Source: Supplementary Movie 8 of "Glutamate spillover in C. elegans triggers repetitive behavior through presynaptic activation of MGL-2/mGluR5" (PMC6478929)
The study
The authors remove the glutamate transporter GLT-1, found in the CEPsh glia of C. elegans, and study how impaired glutamate clearance affects neural activity and locomotion. AVA is an interneuron that drives backward movement.

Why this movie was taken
It is the mutant recording, paired with a wild-type one (Movie 7). A first-day adult glt-1(ok206) animal is held in a microfluidic chamber, paralysed with tetramisole and continuously given food cue (bacteria-conditioned medium). AVA expresses iGluSnFR (extracellular glutamate sensor) and RCaMP (calcium indicator). The two channels were recorded simultaneously and are shown side by side. Left: glutamate signal, measured in the outlined AVA process in the nerve ring. Right: calcium signal, measured in the AVA cell body (arrow). Colours appear to be an intensity scale, dark blue low to orange/yellow high; no colour key is given. Images taken at 1 per second for 9 min, played at 30X; about half the file's frames are repeats. No clock or scale bar.

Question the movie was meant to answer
Without GLT-1, how do the glutamate signal at the AVA process and calcium in the AVA cell body behave over time, and how do they relate to each other?

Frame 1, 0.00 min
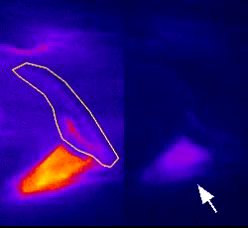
AVA is a command interneuron. Its cell body sits beside the nerve ring, and its process runs into the ring, where it receives input from other neurons, including glutamatergic ones. In other work, glutamate opens ionotropic receptors such as GLR-1 and NMR-1 on AVA, and the active neuron drives the motor neurons for backward movement. CEPsh glia wrap the nerve ring and normally take up glutamate through GLT-1. This animal lacks that transporter, so released glutamate must diffuse away or be cleared by other transporters. The recording asks whether glutamate then builds up or fluctuates at AVA, and whether calcium follows. Tetramisole paralyses the muscles, so AVA's activity cannot be expressed as a reversal.

At the start, AVA appears to be in a low state. iGluSnFR is dim along most of the outlined process, with one modestly brighter stretch near the soma. The soma's own intense iGluSnFR signal probably reflects abundant sensor there, including protein still in transit, rather than high synaptic glutamate. RCaMP in the soma is weak but clearly above background, consistent with low calcium and no strong depolarization. A single frame cannot define the baseline, because brightness also depends on sensor expression; later changes within each region will be the evidence.

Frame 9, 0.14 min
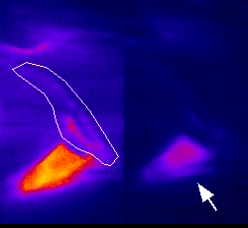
AVA has begun to depolarize: RCaMP in its soma rises steadily over about 8 seconds, brightest in the broad part of the cell body, and has not fallen back. In other work AVA shows graded, sustained potentials, so a smooth climb like this probably reflects slow calcium entry through voltage-gated channels, with the sensor's own kinetics smoothing it further. The rise is still modest.

iGluSnFR along the outlined process does not change beyond flicker; the brighter stretch near the soma stays much as it was. Calcium is therefore rising without a visible glutamate rise at this process. AVA could be driven by gap junctions or other transmitters, by glutamate outside the measured region, or by a rise too small or brief to resolve here. The blue excitation light may also have stimulated the animal's photosensory neurons at the start of recording. A focus shift is less likely, because the soma's iGluSnFR does not brighten in parallel.

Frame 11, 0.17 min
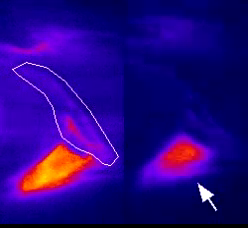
AVA's depolarization has abruptly steepened. RCaMP in the soma barely rises at first, then jumps within about one second, by more than over the preceding several seconds, with the strongest signal still in the broad part of the cell body. The earlier picture of a purely smooth, graded climb therefore needs amending: a slow ramp has led into a fast step. Probably a burst of input arrived, or the ramp brought AVA to a voltage at which calcium channels open in a self-reinforcing way. The two could act together.

iGluSnFR gives some support to an input. In the outlined process it rises by roughly 2%, and in the neurite outside the outline by about 4%, starting in the sample just before the calcium jump, and both stay raised through it. The slow calcium ramp had no such rise, so it probably had another source. The step is small and is so far a single case. Faint RCaMP signal also brightens in the tissue beyond the soma, which may be AVA's own process or out-of-focus neurites becoming active; a change in red-channel illumination could contribute, but the soma's increase is far larger.

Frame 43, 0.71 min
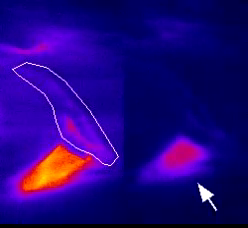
AVA has completed an active episode, switched off, and is just starting to turn on again. After the fast step, RCaMP in the soma climbs further, stays high from about 0.25 to 0.5 min with only a slight sag, then drops steeply and reaches its low near 0.68 min; by 0.71 min it is edging up. The episode lasts about 24 seconds. In other work, AVA in immobilized worms shows bouts of activity read as fictive backward movement (PMC6624016).

Glutamate at the process follows this sequence. iGluSnFR in the outline drifts down slowly during the plateau, then falls by about 6% between 0.51 and 0.69 min, while the soma's iGluSnFR loses only about 2%, the part that bleaching could explain. The outside neurite falls too. The glutamate decline runs some 2 seconds ahead of the soma's calcium, so withdrawal of glutamatergic drive probably helped end the episode, although RCaMP and calcium clearance are slower than iGluSnFR. At 0.71 min iGluSnFR in both places steps back up by 4-6% in one sample, while soma calcium has hardly begun to rise. The fading and return of glutamate here show that losing GLT-1 does not leave the signal stuck high.

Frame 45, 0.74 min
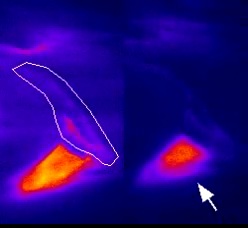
AVA has switched on again before its calcium finished falling. RCaMP in the soma rebounds strongly within two seconds, with much of the gain in the first second, and is still rising. The pause between the two active states lasts about 9 seconds. No slow ramp precedes this rise. AVA was probably still partly depolarized, so fresh input could quickly re-trigger it.

Faint RCaMP signal in the neurites and the tissue farther from the soma also increases, as in the first activation, consistent with calcium rising in AVA's process, though out-of-focus light may contribute.

iGluSnFR in the outlined process and the outside neurite stepped up one sample earlier, at 0.71 min, and holds its raised level while soma calcium jumps. Glutamate therefore appears at the process just before calcium climbs in the cell body, the order expected if glutamatergic input triggers the activation. RCaMP's slower response and the one-second sampling leave the true delay uncertain, and gap-junction drive may act alongside. The signal stays up rather than flashing, so release is probably sustained or glutamate lingers; this interval cannot tell which.

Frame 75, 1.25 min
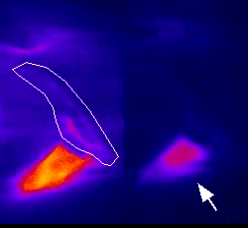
AVA has run through a second sustained active state and is leaving it. RCaMP in the soma gains only a little more, peaks at about 0.8-0.9 min, sags slowly until about 1.15 min, then drops steeply, ending still above its starting level. This repeats the shape of the first episode: rapid onset, plateau, slow sag, abrupt end, about 29 seconds in all. The repetition suggests AVA switches between a high and a low state. The sag may reflect calcium-channel inactivation, growing potassium current or weakening input.

During the plateau, faint RCaMP signal follows a curved path like that of the outlined process and fades as the soma falls, strengthening the case that AVA's own neurite shares the calcium rise.

iGluSnFR in the outlined process stays raised through the plateau with a slow decline, then falls by about 7% between 1.12 and 1.25 min, far more than the soma's 1-2%. The outside neurite falls with it. The glutamate fall again runs about 2 seconds ahead of soma calcium. Both the maintenance and the end of this state therefore track glutamate at the process, which favours loss of glutamatergic drive over a purely internal shut-off.

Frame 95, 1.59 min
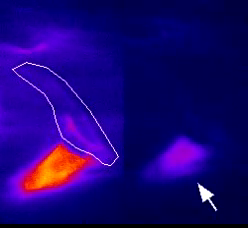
AVA now stays off and its calcium drains away. RCaMP in the soma falls smoothly for about 20 seconds with no rebound, unlike the first episode, which was soon followed by a new activation. The decline has two phases: the steep drop that ended the plateau, then this slower fall that flattens toward 1.59 min. Probably the first phase marks most of AVA's calcium channels closing, while the second reflects pumps and exchangers clearing residual calcium from the large cell body, perhaps with slow repolarization. The tail seems too long for RCaMP's release of calcium alone to explain it. The faint RCaMP signal in the neurites is almost gone, consistent with AVA's process also returning to low calcium.

iGluSnFR in the outlined process stays at the low level it reached when the state ended, drifting down only about 2%, with no step. The absence of a glutamate step thus coincides with AVA's longest silence so far. Glutamate at the process can fall and remain low without GLT-1, so diffusion and other transporters probably clear it well enough here.

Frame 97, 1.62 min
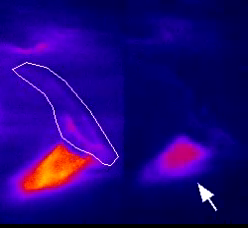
AVA is switching on for a third time. RCaMP in its soma edges up at first, then jumps within about one second, brightest in the broad part of the cell body, and faint signal reappears in the neurites beyond it. This onset is as abrupt as the second but starts after some 20 seconds of decline, so neither a long ramp nor an incompletely ended plateau is needed.

Glutamate rises with it. iGluSnFR in the outlined process gains about 5% over the two samples in which calcium edges up and jumps, after many seconds without change, and the outside neurite gains about 8%. The soma's iGluSnFR changes by less than 1% although calcium rises most there, so leakage of the RCaMP signal into the glutamate channel cannot explain it. A focus shift large enough to brighten the process should also have altered the soma. A burst of glutamatergic input therefore probably triggered this activation, with AVA's calcium channels amplifying it. In other work AVA is cholinergic (PMC4769160), so the glutamate should come from partner neurons rather than from AVA itself. Here the two signals rise too close together for these samples to order them firmly.

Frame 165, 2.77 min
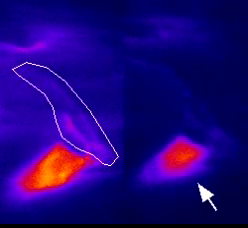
AVA is now cycling repeatedly between its high and low calcium states. The third state lasts until about 2.1 min, some 28 seconds; the fourth runs from 2.27 to 2.54 min, only about 16 seconds; and the fifth has begun by 2.71. Each low period lasts about 10 seconds, shorter than the one before the third. AVA restarts while calcium has just about levelled in its soma. The later peaks are slightly lower, perhaps from calcium-channel inactivation or RCaMP bleaching.

Faint RCaMP along AVA's curved process and in the tissue farther along brightens and fades with each state, supporting calcium cycling through the neuron or coupled partners.

iGluSnFR in the outlined process cycles in step: it falls about 7% as the third state ends, rises 6% at the fourth onset, falls again, and rises 5% at the fifth. At the last two onsets most of that rise is complete in the sample where soma calcium has barely moved, and at each end glutamate falls 1-2 seconds or so before soma calcium. The outside neurite does the same. These signals sit on a slow dimming shared with the soma, probably bleaching. The recurring order fits glutamatergic input switching AVA on and its withdrawal letting AVA switch off.

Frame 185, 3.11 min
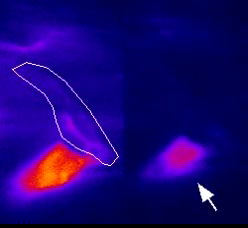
AVA holds its fifth active state, about 23 seconds from its onset, and then switches off. RCaMP in the soma stays near its plateau until 3.03 min, then falls modestly by 3.06 and steeply by 3.11 min. As in the earlier episodes, a sustained state ends abruptly.

Faint RCaMP along the neurite and in the tissue farther from the soma has lost more than half its signal by 3.06 min, while the soma is still bright. A thin process, with little volume for its membrane, would clear calcium sooner, which supports the idea that the slow somatic tail partly reflects residual calcium.

iGluSnFR in the outlined process drops first. It begins to fall at about 3.03 min, while soma calcium is still near its plateau, and has lost about 6% by 3.06, completing nearly all of its decline before the soma has lost half its calcium signal. The outside neurite falls with the same timing. The order is glutamate, then neurite calcium, then soma calcium, which fits excitatory drive being withdrawn from the neurite and AVA's channels closing in response. RCaMP's slower decay probably stretches the delay.

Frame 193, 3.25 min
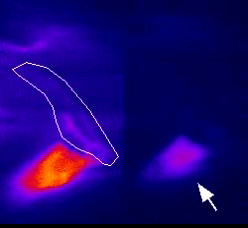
AVA stays off, and its cell body is clearing the calcium left from the fifth active state. RCaMP in the soma keeps falling for about 4 seconds after the steep drop, then nearly levels off from about 3.2 min, with no rebound. This repeats the two-phase decline after the second episode, though here it flattens sooner. Pumps and exchangers probably slow as calcium approaches its resting level. A small continuing calcium entry, if AVA remains slightly depolarized, could also hold the signal up, and RCaMP brightness alone cannot distinguish these. The last faint RCaMP signal in the tissue farther from the soma also fades, so AVA's process or its coupled partners appear quiet too.

iGluSnFR in the outlined process and the outside neurite stays at the low level reached when the state ended. The glutamate change is already over while somatic calcium is still draining, so this tail reflects AVA's own clearance rather than lingering glutamate that this sensor can resolve.

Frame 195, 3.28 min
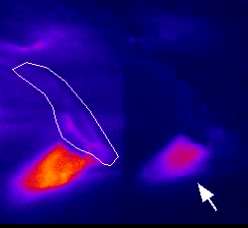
AVA is switching on for a sixth time, about ten seconds after the fifth state ended. RCaMP in the soma edges up in the first second and then jumps in the next, much like the third onset. Faint RCaMP returns along the curved process and in the tissue farther from the soma at the same jump, so calcium rises across AVA, perhaps with coupled partners, rather than in the soma alone.

Glutamate arrives first. iGluSnFR in the outlined process gains about 5% in the sample where soma calcium only edges up, and is then already at its full level when calcium jumps one second later. The neurite outside the outline gains about 8% in that same first sample; the soma's iGluSnFR changes by under 2%. The small calcium foot is therefore probably the direct response to glutamate at the neurite, and the jump its amplification by AVA's voltage-gated calcium channels, helped by any depolarization left over. Because iGluSnFR responds faster than RCaMP, the one-second lead may overstate the biological delay, but it does place the glutamate rise at the very beginning of the activation.

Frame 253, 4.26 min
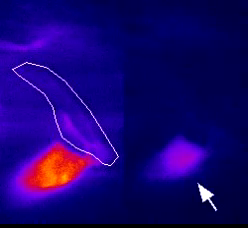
AVA goes through its sixth active state and then a seventh, and by 4.26 min it has switched off again. RCaMP in the soma is highest near 3.4 min, is falling steeply at 3.6, rises again from 3.75, stays high through about 4.09 and then drops. The low near 3.7 min is a real switch-off: faint RCaMP along the curved process is nearly gone while the soma still holds residual calcium, as at 3.06 min. The sixth state lasts about 18 seconds and the seventh about 23, with some 10 seconds between them. The seventh reaches a similar peak, so AVA's calcium entry is not progressively failing.

iGluSnFR along the outlined process matches both states. It stays raised through the sixth, falls about 6% by 3.6 min, steps up by about the same amount at the seventh onset, stays raised through 4.06 and falls again by about 6%. The outside neurite does likewise. Each raised period lasts almost as long as the calcium state it accompanies, so AVA does not appear to hold itself on once the glutamate signal has fallen. Sustained release from partner neurons active during the backward command probably supports each state.

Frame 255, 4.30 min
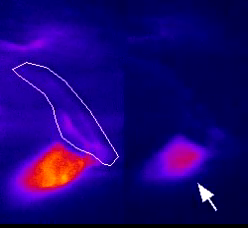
AVA is switching on for an eighth time, within about ten seconds of ending its seventh state and with calcium still in the cell body. RCaMP in the soma edges up over the first second and jumps in the next, the same small-foot-then-step seen at the third and sixth onsets. The repeated shape suggests a threshold: a modest input, perhaps added to leftover depolarization, probably brings AVA to where its calcium channels open regeneratively. Faint RCaMP reappears along the curved process and in a spot beside the soma, mostly with the jump, so AVA's neurite appears to join in.

That input shows up as glutamate. iGluSnFR along the outlined process rises by about 5% during the foot and gains little more at the jump, and the outside neurite rises by about 7% at the same moment. Glutamate therefore again leads the main calcium rise, which strengthens it as a trigger. Slower RCaMP kinetics could produce part of the lag, and gap-junction input arriving with the glutamate remains possible.

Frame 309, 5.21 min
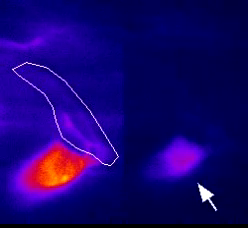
AVA finishes its eighth active state, enters a ninth, and has switched off again by 5.21 min. RCaMP in the soma peaks near 4.45 min and is falling steeply by 4.58, when signal along the curved process has almost gone, so this was a real switch-off after about 17 seconds. AVA restarts by 4.72 min from incompletely cleared calcium and reaches a slightly lower peak, which sags gradually until about 5.05 min before calcium drops again, after about 24 seconds. The sag may reflect calcium-channel inactivation or growing potassium current. State length varies from episode to episode, which fits changing network input better than a fixed internal timer.

iGluSnFR in the outlined process follows both cycles: it falls about 7% as the eighth state ends, rises by about the same amount at the ninth onset, drifts down slightly during the plateau and falls again from about 5.05 min, reaching its low before soma calcium does. The outside neurite follows the same course, so its dimming at switch-off is mainly a fall in glutamate, with at most a small contribution from tissue movement. Glutamate also returns to about the same low level each time, so none accumulates visibly from cycle to cycle.

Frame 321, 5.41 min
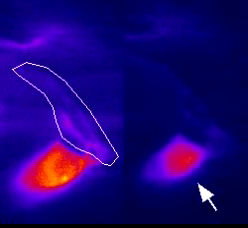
AVA switches on for a tenth time, before its cell body has cleared the calcium from the ninth state. RCaMP in the soma levels at 5.24-5.26 min, edges up at 5.28, jumps within the next two seconds, then climbs more slowly toward a plateau by 5.41. Faint RCaMP beside the soma and along the curved process is just detectable at 5.28 and clear at 5.30, slightly ahead of the soma relative to its final level. This hints that calcium enters the neurite first, where input arrives and the small volume lets calcium rise quickly, but the early signal is close to flicker. The slowing climb probably marks calcium extrusion catching up with entry through open channels.

iGluSnFR in the outlined process gains more than 4% at 5.28 min, most of its eventual rise of about 7%, while soma calcium has barely moved. The outside neurite gains about 6% in the same sample and the soma's iGluSnFR about 1%. So the order at this onset is glutamate at the neurite, then calcium in the neurite, then calcium in the soma, as expected if glutamatergic input starts the activation, with sensor speed contributing to the spacing.

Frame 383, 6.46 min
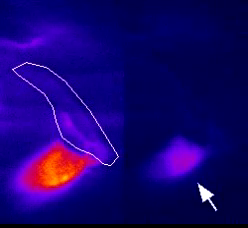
AVA completes its tenth active state and an eleventh, and is off again by 6.46 min. RCaMP in the soma sags gradually until about 5.87 min, then falls; the eleventh state begins at about 6.05 and ends near 6.37. Faint RCaMP beside the soma and along the curved process nearly vanishes at both lows, so these are real switch-offs, with residual calcium left in the cell body. The tenth state lasts about 37 seconds and the eleventh about 19, so the cycle is not simply shortening; variable network input probably sets when each state ends. The eleventh peak is slightly lower than the tenth's and close to the level at which the tenth ended, so slow RCaMP bleaching or incomplete recovery of calcium entry may contribute.

iGluSnFR in the outlined process stays raised for the whole of the long tenth state, falls about 6% by 5.94 min, rises again with the eleventh and falls with its end. The outside neurite follows. A longer calcium state thus comes with a longer glutamate signal, which argues that glutamatergic drive helps set state length, rather than each state running on its own after a brief trigger. Calcium-active partners could also keep releasing glutamate because AVA is active, so the loop may run both ways.

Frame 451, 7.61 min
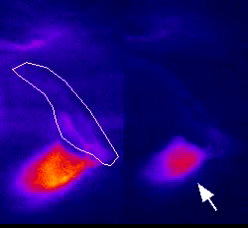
AVA passes through its twelfth active state, its longest so far, switches off, and has entered a thirteenth by 7.61 min. RCaMP in the soma rises from about 6.55 min, sags gradually through 7.16 and is low at 7.43, giving roughly 40 seconds of uninterrupted activity. The steady sag probably reflects calcium-channel inactivation or growing potassium current. The thirteenth state returns almost to the twelfth's level, so the sag is mostly reversible rather than RCaMP bleaching. Faint RCaMP beside the soma and along the curved process fades and returns with the soma.

iGluSnFR in the outlined process and the outside neurite again brackets the calcium. It steps up just as soma calcium starts to rise, stays raised for the whole of the long state with only a slight sag, falls about 5% by 7.25 min ahead of the soma, remains low at 7.43, and rises by about 6% with the thirteenth onset. Soma calcium sags proportionally more than the glutamate signal, so the sag is more likely AVA's own adaptation than fading input, whereas the end of the state coincides with a sharp loss of glutamate.

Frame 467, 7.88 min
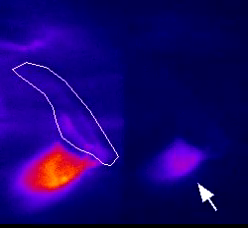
AVA ends its thirteenth active state and is clearing calcium again, after only about 17 seconds of activity. That is far shorter than the twelfth state, which again argues against a fixed internal timer. RCaMP in the soma sags slightly through 7.75 min, falls steeply from about 7.77 to 7.85, and is flattening by 7.88, the same abrupt drop and slower tail seen at earlier switch-offs. Faint RCaMP beside the soma and along the curved process falls slightly sooner and is almost gone by 7.87, while the soma still holds calcium, again fitting faster clearance from the thin neurite.

iGluSnFR along the outlined process falls ahead of both. It holds its raised level until 7.75 min, then loses about 6% within roughly 4 seconds and is near its low when soma calcium is only about half-way down. The outside neurite does the same, while the soma's iGluSnFR loses about 1%. A drop in glutamate at the process therefore marks the end of this state too, and probably removes the drive that kept AVA's calcium channels open; inhibition or potassium current may act with it. Without GLT-1, the glutamate signal still falls within seconds.

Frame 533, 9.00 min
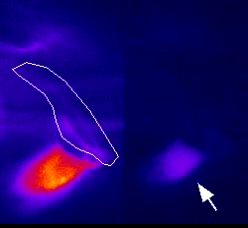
AVA completes a fourteenth active state and then stays off to the end, about 40 seconds, the longest quiet period seen. RCaMP in the soma rises at about 7.98 min, stays high to 8.29, drops, then drains slowly and nearly levels by 9.00, with no short activation in between. Residual calcium therefore does not guarantee re-triggering; fresh network drive is probably needed too.

Glutamate fits that reading. iGluSnFR in the outlined process rises about 6% with the fourteenth onset, falls about 9% as the state ends, ahead of soma calcium, and then stays flat with no step through the whole quiet period. The outside neurite behaves alike. Faint RCaMP appears at the matching place only while AVA is on, so this is probably a neurite of AVA or its left-right partner.

Across nine minutes without GLT-1, all fourteen calcium states come with a raised glutamate signal at the outlined process, weak at the first and clear afterwards, that starts with or just before the calcium jump and falls about 2 seconds before soma calcium. Glutamate shows no visible build-up between states, although slow bleaching and drift could hide one. The cause of the repeated switching, and GLT-1's part in it, needs comparison with wild-type animals.

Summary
AVA receives glutamatergic input in the nerve ring and, in other work, commands backward movement while active. CEPsh glia normally take up glutamate there through GLT-1, which this animal lacks. Over nine minutes AVA switched fourteen times between low and high calcium and was on for about 60% of the time. The first onset followed a ramp of about 8 s and jumped near 0.17 min; later onsets (0.73 to 7.98 min) jumped without a long ramp. Active states lasted about 16 s (fourth) to 40 s (twelfth), then ended in a drop and a slow somatic tail. iGluSnFR in the outlined process followed the same on-off pattern on top of a slow dimming, probably bleaching and slight drift. It stepped up with or just before each calcium jump (about 2% at the first, 4-7% later), stayed raised, and fell about 2 s before soma calcium. Glutamatergic input probably switches AVA on, with its own calcium channels amplifying each step, and loss of that input lets it switch off. After the last state both signals stayed low from about 8.4 to 9.00 min.

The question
The movie answers the relation for this animal. Without GLT-1, glutamate at the AVA process and calcium in the soma rise and fall together in all fourteen states. After slow trends are removed they correlate at about 0.84, rising to 0.91 if glutamate leads by 1-2 s. The glutamate steps are small on this display, but they follow the process as brightening rather than displacement, and are far weaker in the soma, where RCaMP rises most, so movement or channel leakage is an unlikely cause. No sustained build-up is visible between states, though bleaching could hide a slow one. In the wild-type recording (Movie 7), glutamate and calcium were also coupled, so coupling itself is not new in the mutant. There AVA stayed low until about 4.5 min and then showed one long state to about 7.3 min, with glutamate dips and only partial calcium dips. The mutant difference is therefore repeated full switching. One animal of each genotype cannot establish the cause, and repeated AVA bouts also occur in other immobilized worms (PMC6624016).

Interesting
1. At eleven of fourteen onsets, more than 60% of the glutamate rise was complete in the sample where soma calcium had made less than 20% of its rise (for example 0.71, 3.27, 4.28, 5.28 min). This makes glutamate a likely trigger and explains the small calcium foot. Confidence is moderate, because iGluSnFR is faster than RCaMP and sampling is one per second. Faster imaging with AVA-specific loss of glutamate receptors would test it.

2. Each glutamate signal lasted almost exactly as long as its calcium state, from about 15 to 39 s, so AVA seems not to sustain itself after glutamate falls. AVA is cholinergic (PMC4769160), so partners must release it. RIM is a candidate: it forms gap junctions with AVA, and its glutamate prolongs reversals (PMC8570696), so the loop could run both ways. Confidence is high for the match and low for the source. Removing glutamate release from RIM alone would test it.

3. The off periods were far more regular than the on periods: eleven of thirteen gaps lasted 9-12 s, the others about 16 and 25 s. A recovery process in the circuit, perhaps feedback of glutamate onto its own release, may set when AVA can restart. Confidence is moderate for the pattern in this animal and low for the mechanism. Recording more mutants, with and without presynaptic metabotropic glutamate receptors, would test it.

